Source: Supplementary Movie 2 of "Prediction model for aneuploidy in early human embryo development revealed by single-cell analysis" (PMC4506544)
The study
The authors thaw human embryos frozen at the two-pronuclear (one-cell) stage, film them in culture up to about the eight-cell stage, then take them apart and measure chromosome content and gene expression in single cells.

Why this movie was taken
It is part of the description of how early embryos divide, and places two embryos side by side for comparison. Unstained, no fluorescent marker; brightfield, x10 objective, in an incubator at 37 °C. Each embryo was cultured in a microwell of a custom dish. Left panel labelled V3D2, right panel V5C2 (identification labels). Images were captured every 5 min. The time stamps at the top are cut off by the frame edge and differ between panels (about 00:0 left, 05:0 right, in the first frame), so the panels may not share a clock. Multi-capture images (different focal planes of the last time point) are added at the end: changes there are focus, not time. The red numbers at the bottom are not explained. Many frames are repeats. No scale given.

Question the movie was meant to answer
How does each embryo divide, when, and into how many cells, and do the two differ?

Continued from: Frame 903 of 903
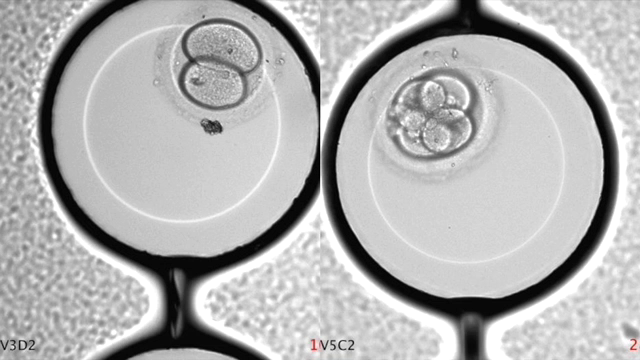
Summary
Human zygotes start development on mainly maternal stores. Pronuclear envelopes break down, a spindle separates the parental chromosomes, and actomyosin furrows divide the cytoplasm without growth. V3D2 kept a central pronucleus-like structure until about 05:00 to 05:10 on its clock. It lengthened at about 07:40, indented on two opposite sides one time point later, and had two similar blastomeres by about 07:50. Membrane near the contact stayed ragged until about 09:30. It then stayed at two cells to the end of timed filming, about 11.7 hours after cleavage.

V5C2, on a clock about five hours ahead, kept a pronucleus through an early spell of cortical ruffling and lost it by about 10:20. The embryo turned over near 08:05 and back near 11:00, which changed what was in view but not its stage. Its membrane drew in on one side from 12:30, notched there by 12:45, and was blebbing by 12:50; a second border cut in by 13:00. Three large outlines could be followed from about 13:40, and a further lobe stood out from about 15:50. The cells then slid, rounded and overlapped for hours. A multipolar spindle is a likely cause, but no spindle or chromosome is visible here. The closing frames are a focal series.

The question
The movie answers this partly. The embryos clearly differ: V3D2 divides once, nearly evenly, into two (frames 281 to 301), and focal planes show no third cell (707 to 903). V5C2 forms several cells in one disordered event starting at a similar interval after pronuclear fading (281 to 415), so timing to first furrowing does not separate them. Its count is less certain. Three large profiles are clear at frame 521, four fit best at 705, and the focal series shows four overlaps, as expected for four cells packed in a ring, agreeing with the authors' one-to-four label. Whether all four separated together or the last came later is not settled, and a small hidden cell is possible.

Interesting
First, V5C2's cleft and blebs came before separate lobes. Furrow signals may have been spread among several spindle midzones, or cortical control may have failed independently. The embryo that divides into three in the authors' companion movie is cut by mostly smooth borders with few vesicles, so heavy blebbing is not a necessary part of multi-way cleavage. I am confident of the blebbing, not its cause. Live imaging of actin, RhoA activity and microtubules, with centrosome staining, would distinguish these.

Second, fading to first deformation took about two and a half hours or slightly less in V5C2 and about two and a half in V3D2, both close to the mean of about 150 minutes measured in other human zygotes (PMC11199590). If V5C2's spindle was multipolar, the checkpoint may not have delayed anaphase. Confidence is low with two embryos; in that study only one of five zygotes with multipolar segregation cleaved directly. Chromosome-labelled imaging of many embryos, with and without checkpoint inhibition, would test it.

Third, V3D2 showed no second furrow in this clip, but that was not arrest. The authors' third movie follows the same embryo: one blastomere divides at about 19:50 to 20:00, some twelve hours after the first cleavage, and the embryo is labelled as reaching four cells. That is an ordinary second cycle (median about 11.5 hours, PMC7676704). Regular cleavage still does not guarantee correct chromosomes, which single-cell sequencing would have to show. V5C2 also showed no new furrow for over eleven hours, so longer filming would be needed to learn whether its cells can divide again.

